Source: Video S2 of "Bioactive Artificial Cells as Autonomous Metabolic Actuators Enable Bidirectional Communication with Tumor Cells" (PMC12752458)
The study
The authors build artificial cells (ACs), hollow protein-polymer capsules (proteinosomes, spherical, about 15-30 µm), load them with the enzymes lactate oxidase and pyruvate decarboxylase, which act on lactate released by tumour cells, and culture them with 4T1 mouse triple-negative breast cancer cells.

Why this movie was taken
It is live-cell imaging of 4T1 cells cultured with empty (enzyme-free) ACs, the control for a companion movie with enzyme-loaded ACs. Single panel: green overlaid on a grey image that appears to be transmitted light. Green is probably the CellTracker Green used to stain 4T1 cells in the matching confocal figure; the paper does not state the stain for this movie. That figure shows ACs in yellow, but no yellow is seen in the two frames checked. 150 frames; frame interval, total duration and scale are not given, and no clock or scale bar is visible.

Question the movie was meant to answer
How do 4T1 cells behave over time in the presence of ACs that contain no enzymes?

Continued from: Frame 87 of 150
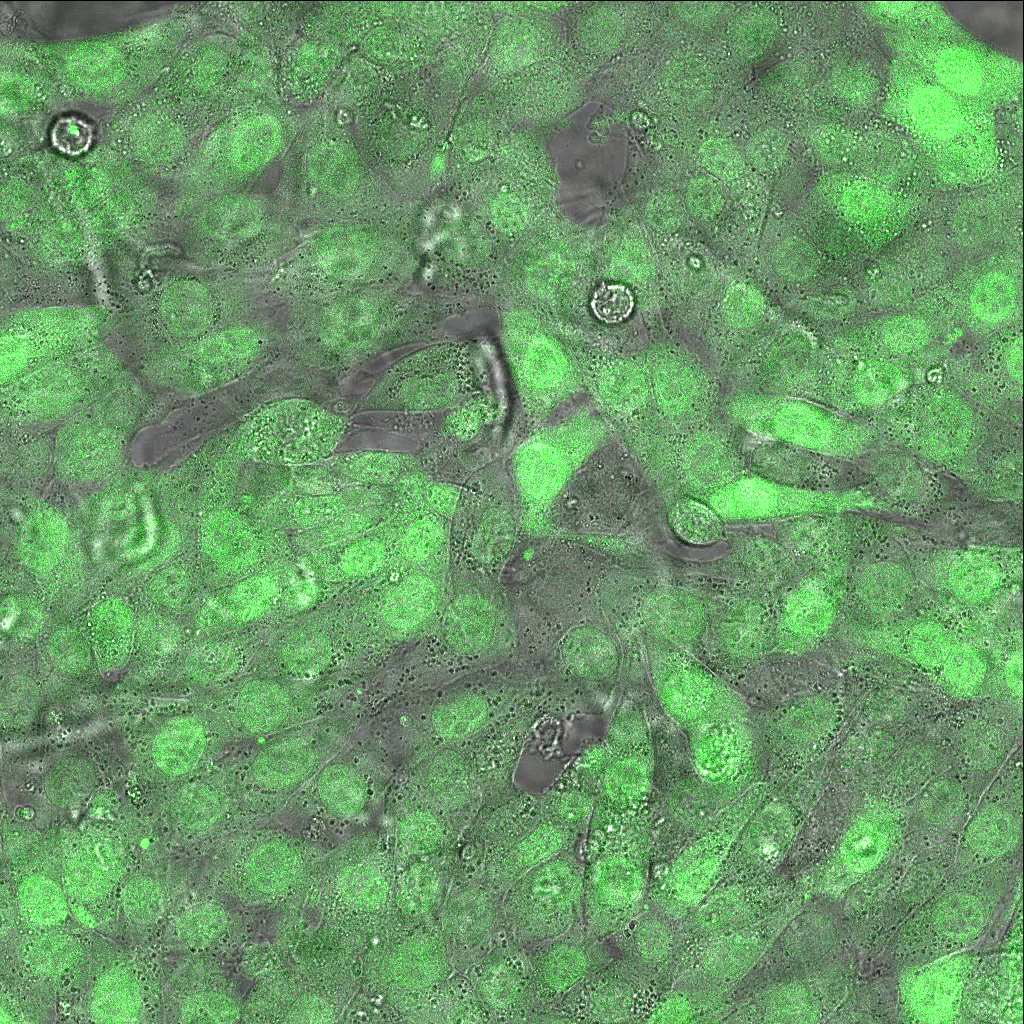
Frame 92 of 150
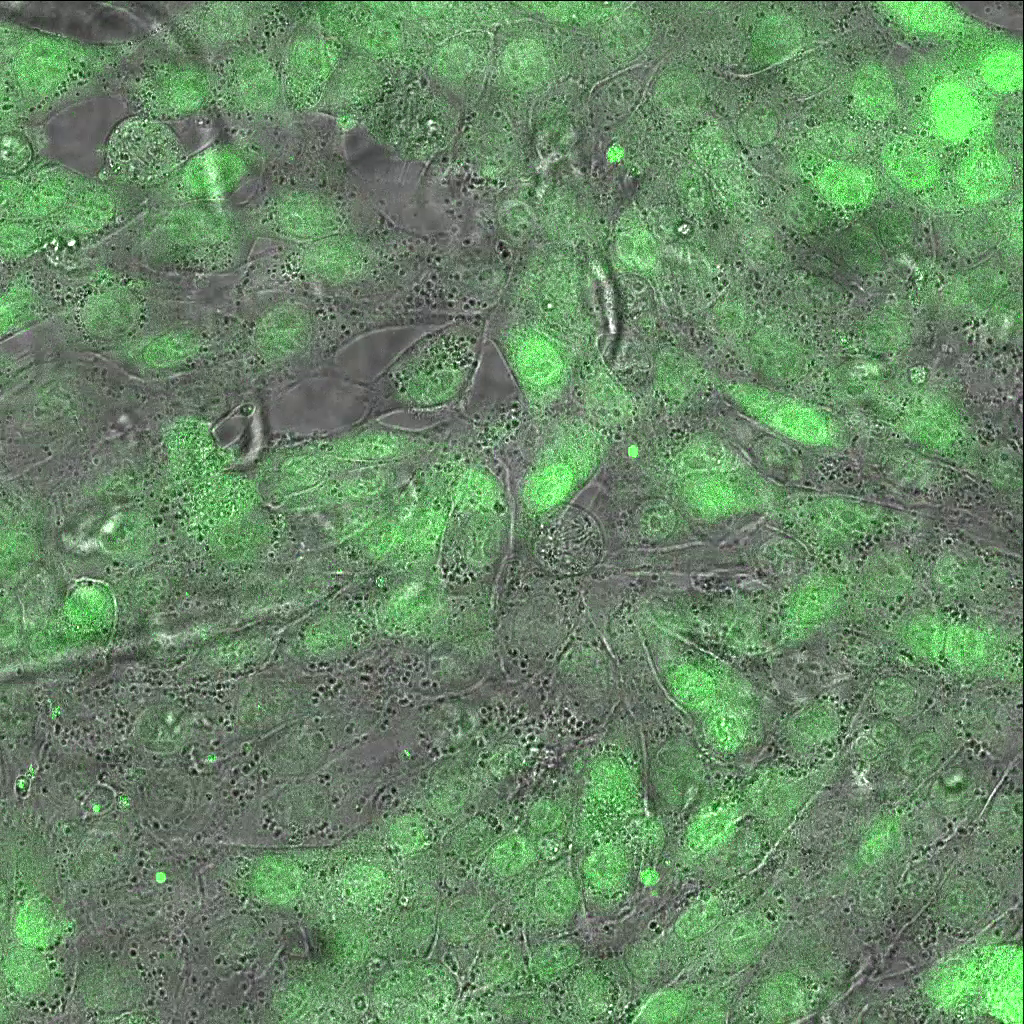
Division again follows mitotic rounding in the 4T1 sheet. The granular cell on the left-hand gap margin domes by frame 88, stays round until 90, then gives way to two lobed, blebbing bodies at 91. By frame 92 they form a flat, two-lobed labelled patch, fitting cytokinesis and quick respreading. The upper sphere left from the earlier weakly labelled pair loses its refractile rim at frame 88 and flattens by 89, supporting slow daughter recovery.

A weakly labelled cell rounds in the central pocket from frame 89 and holds, and a large granular sphere stands in a new opening at upper left by 92; both are probably entering mitosis.

Neighbours close the upper-centre gap and the one around the shrunken, beaded cell, leaving only a granular remnant; whether they extrude or engulf it is unclear. The left-hand gap widens meanwhile.

The last step's abrupt label loss with sharper granules is probably a focus change, so it does not establish stress.

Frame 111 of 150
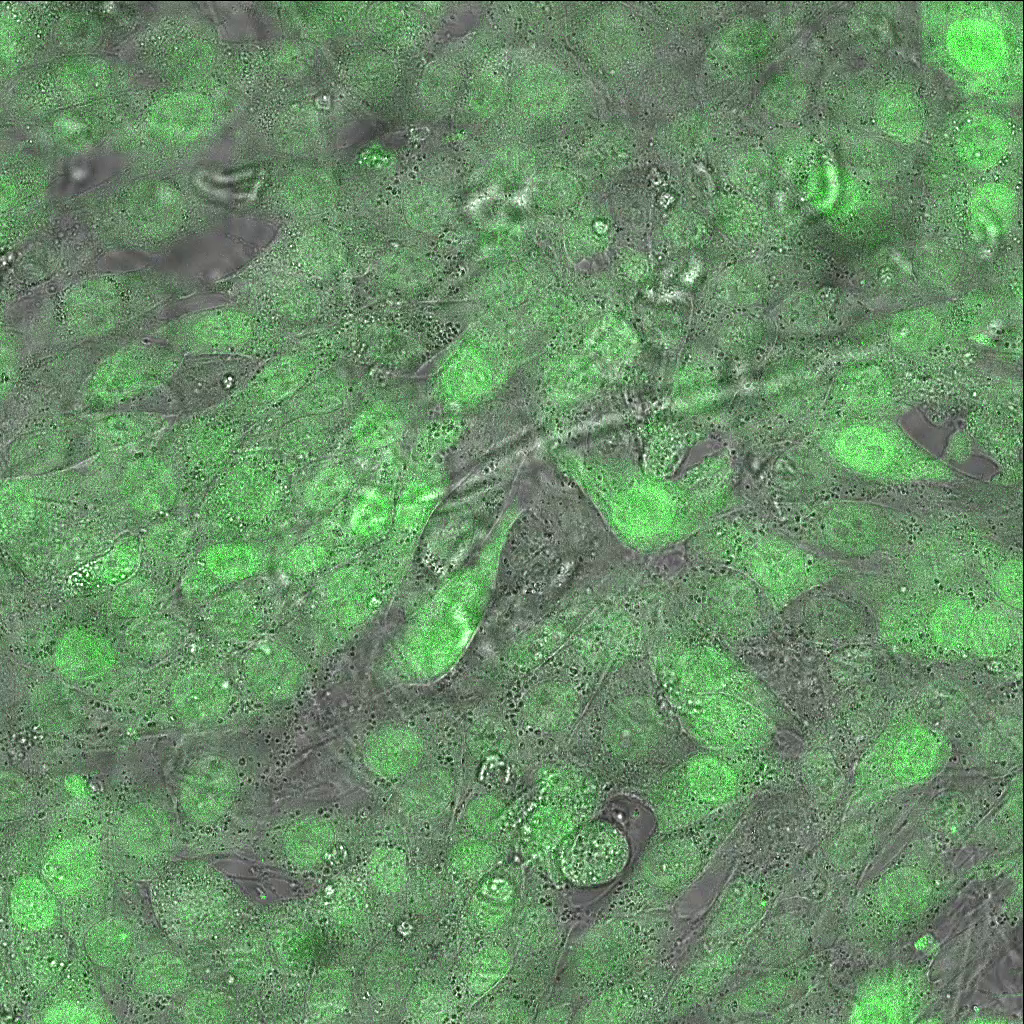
The 4T1 sheet keeps dividing while one well-labelled cell crawls through the space this opens. The granular sphere at upper left is lobed at frame 93, fitting division, and a neighbour becomes a pair at 94. The rounded pocket cell has already become a flat granular patch with some refractile material by frame 95, fitting division, although separate daughters are not clear. Just below, another weakly labelled cell rounds and bares substrate by frame 98, then turns refractile and beaded by 101. Granular cytoplasm lies there by 105, favouring blebbing cytokinesis over death.

The bright neighbour elongates from frame 98 and becomes a teardrop by 108, its broad body advancing down into the opening and its tail tapering behind. This is the polarity expected when protrusion leads and rear adhesions release slowly. The opening closes by 111, as does the left-hand gap, where the granular cell broadens.

At lower right, two touching spheres at frame 105 have merged into the sheet by 108, probably after division. A granular cell at lower centre rounds by 111, probably entering mitosis. Label returns within one frame, at 93, and dips once more at 96, as brief focus changes would produce.

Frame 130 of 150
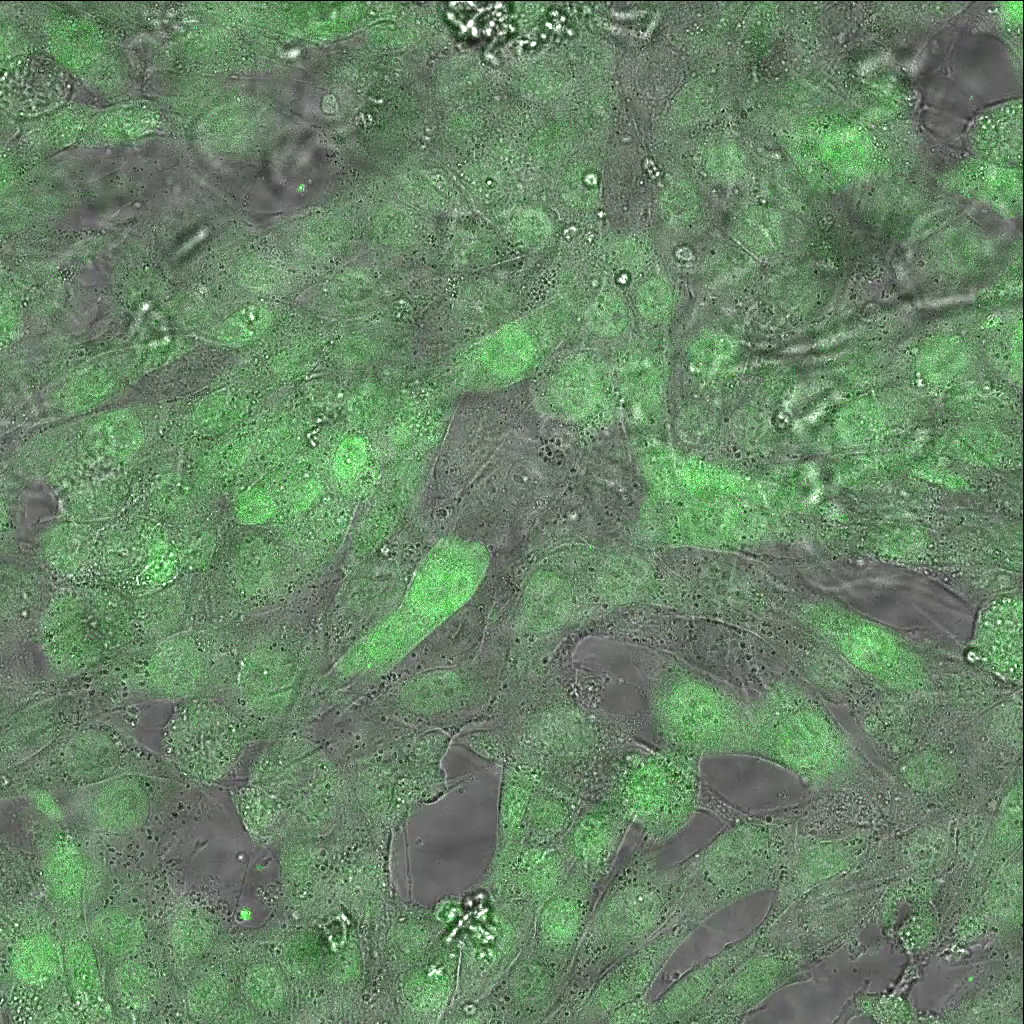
Tension again opens the 4T1 sheet faster than neighbours can cover it. Cells withdraw around an upper-left gap from frame 110, leaving thin strands across it at 117, and the opening peaks near 118 to 122 at about 7% of the field. Crawling neighbours then cover most of it by 130. Faint unlabelled rings show in this gap from about frame 122, so capsule-like bodies are probably still in the dish after going unseen while cells covered the substrate. A round lower-left hole also partly fills from 124, but new clean-edged openings grow at lower centre and right, so the sheet remains short of stable confluence.

The teardrop cell reverses polarity. Its advancing lower end narrows from frame 117, a ragged upper margin broadens by 121, and by 130 the nucleus and broad end lie above a tapered tail. Crowding below may have favoured protrusion on the opposite side, so its earlier downward migration was not persistent. Its bright neighbour flattens into a broad sheet.

The lower-centre sphere becomes two touching bodies at 114, supporting mitosis, then turns beaded; daughter survival is unclear. Beside it, another cell's site holds a refractile cluster from 114 to 130, suggesting apoptosis.

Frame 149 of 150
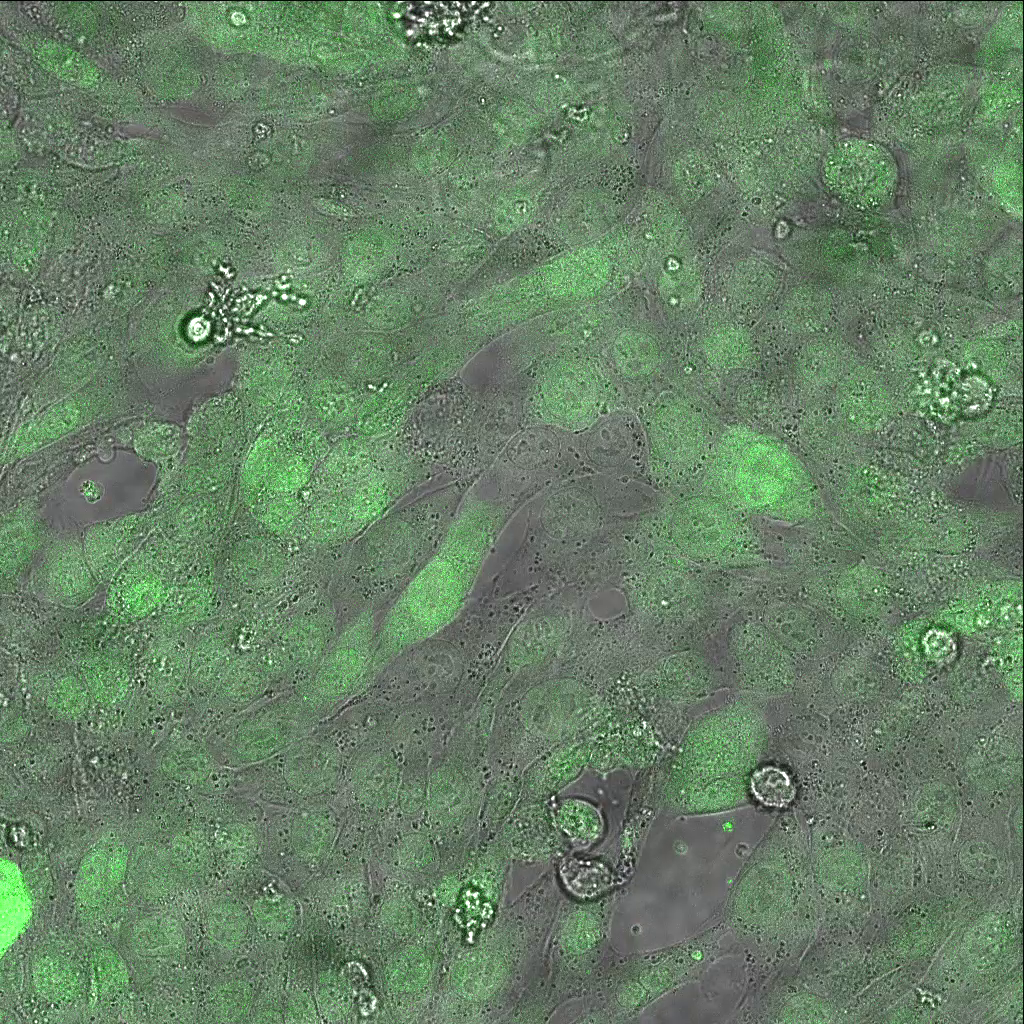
Several 4T1 cells divide nearly in step in the lower-right part of the sheet, so proliferation continues to the end beside the enzyme-free capsules. One of two bright neighbours loses its nuclear outline, is a sphere from frame 136, becomes two bodies at 140 and blebs through 143; one small refractile body remains, so the second daughter probably spread or overlaps its neighbour. Farther right, a sphere at 139 becomes two bodies by 143, with one still round. Two granular spheres beside the opening hold through 146; by 149 the lower appears as two touching bodies, fitting cytokinesis.

This rounding bares substrate at lower right, while weakly labelled cells cover much of the central pocket. The teardrop cell lengthens into a spindle with little net displacement, so its polarity reversal did not start sustained migration.

At upper left, a refractile sphere with beaded strings persists from 135, suggesting apoptosis. The lower-centre cluster also persists, strengthening its death reading.

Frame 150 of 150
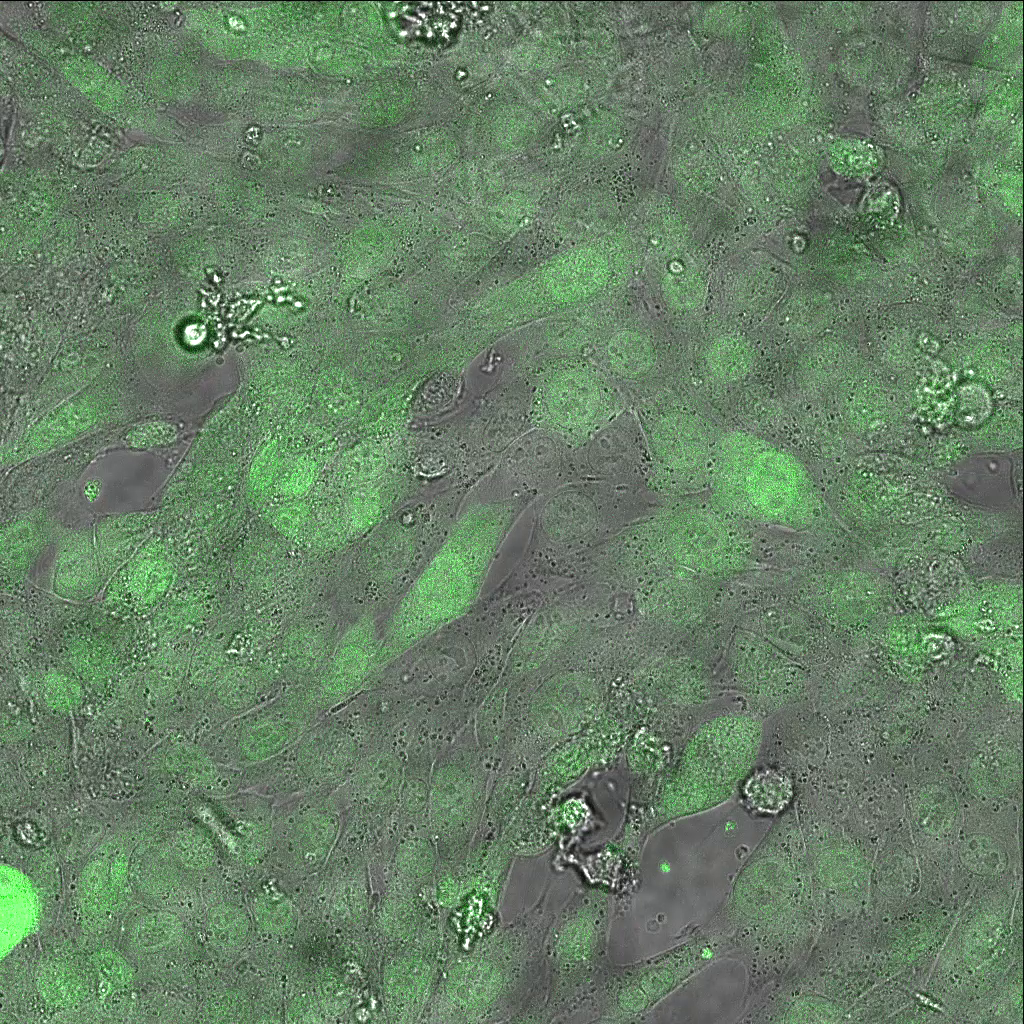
The 4T1 sheet is still dividing in the last frame. At upper right, the large granular sphere splits within one step into a well-labelled oval and a refractile, beaded body with bare substrate beside them, fitting cytokinesis with one daughter still blebbing. In the central pocket, the weakly labelled, granular rounded cell gives way to two separate bodies, probably also by division, and more substrate is exposed above them.

The rounded cells by the lower opening become lobed and beaded, and the sphere farther right roughens, probably from cortical blebbing; their survival cannot be followed. The round cell at the right edge loses its outline, consistent with respreading, while neighbours close a small round hole below the pocket. The two suspected apoptotic clusters persist.

Overall, cells cultured with empty capsules keep proliferating and rearranging, with some apparent death. That loss is not evidence of enzyme action, and this movie alone cannot show whether the shells affect it.

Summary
4T1 cells form a living, adherent sheet in which division, spreading, tension and some death continually reshape cover. At frame 1 they make crowded bands around large gaps holding faint rings, probably empty capsules. From frames 12 to 18 cells round, pinch in two and respread, and such cycles recur through frame 150. Blebbing is frequent and often reversible, so several early death readings proved wrong, including the collapse on the lower band at frame 40. Attachments part at frames 33 and 36 and cells recoil, as expected of tensed adhesions. Labelled cover rises from about 55% of the field early on to 63% by frame 37, then crawling neighbours and thin lamellae, probably helped by new daughters, bring it above 90% by frame 70. It is not stable: mitotic rounding and retraction reopen holes, the largest at upper left peaking around frames 118 to 122 and mostly refilled by 130. Some cells probably die, including a shrunken cell at frame 84 and refractile clusters persisting from frames 114 and 135. Real durations are unknown because the movie gives no frame interval.

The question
Beside enzyme-free capsules, 4T1 cells stay attached, move, divide repeatedly and fill most of the open substrate, with apparent death limited to scattered cells. Compare frames 1, 37, 57 and 87 for the gain in cover; frames 14, 41, 51 and 149–150 show division, and frames 84, 114 and 135 show probable death. The companion movie, apparently with loaded capsules, runs the opposite way: cells round, bead and lose label, and labelled cover falls from about 32% at its first frame to 17% by frame 40 and 9% by frame 60. That contrast fits an enzyme effect, although that culture starts sparser and matching frame intervals are not stated. The movie answers the descriptive question, with limits. Culture-wide collapse is absent, but capsule identity is inferred, no specific viability or death marker is identified, and no capsule-free culture is shown, so a mild effect of the shells cannot be excluded.

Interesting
First, the label fades steadily, while brief one-frame dips come from focus. Dilution of a retained dye by division could contribute, but the bright teardrop cell, which is not seen to divide, loses about 30% of its peak signal from frame 107 to 150, as does the sheet's median. Shared loss by bleaching, leakage or focus drift is therefore likelier for that span. Confidence is moderate. Non-dividing controls and a second, photostable nuclear marker would test this.

Second, neighbouring cells sometimes divide nearly together (frames 49–53 and 136–149). They could be sisters with similar cycle times, or respond to shared stretch or space; chance is possible. Confidence is low. FUCCI imaging, lineage tracing and a spatial randomisation test would distinguish these.

Third, the capsule-like rings become hard to find as cells cover the gaps, yet faint rings show again when the upper-left gap opens around frames 122 to 128. The capsules have therefore probably stayed in the dish, hidden by the sheet's contrast or by focus, but whether cells spread over, displace or engulf them is unknown. Fluorescent shells, confocal stacks and a membrane marker would show their position, and local tracking would test whether contact alters division or death.

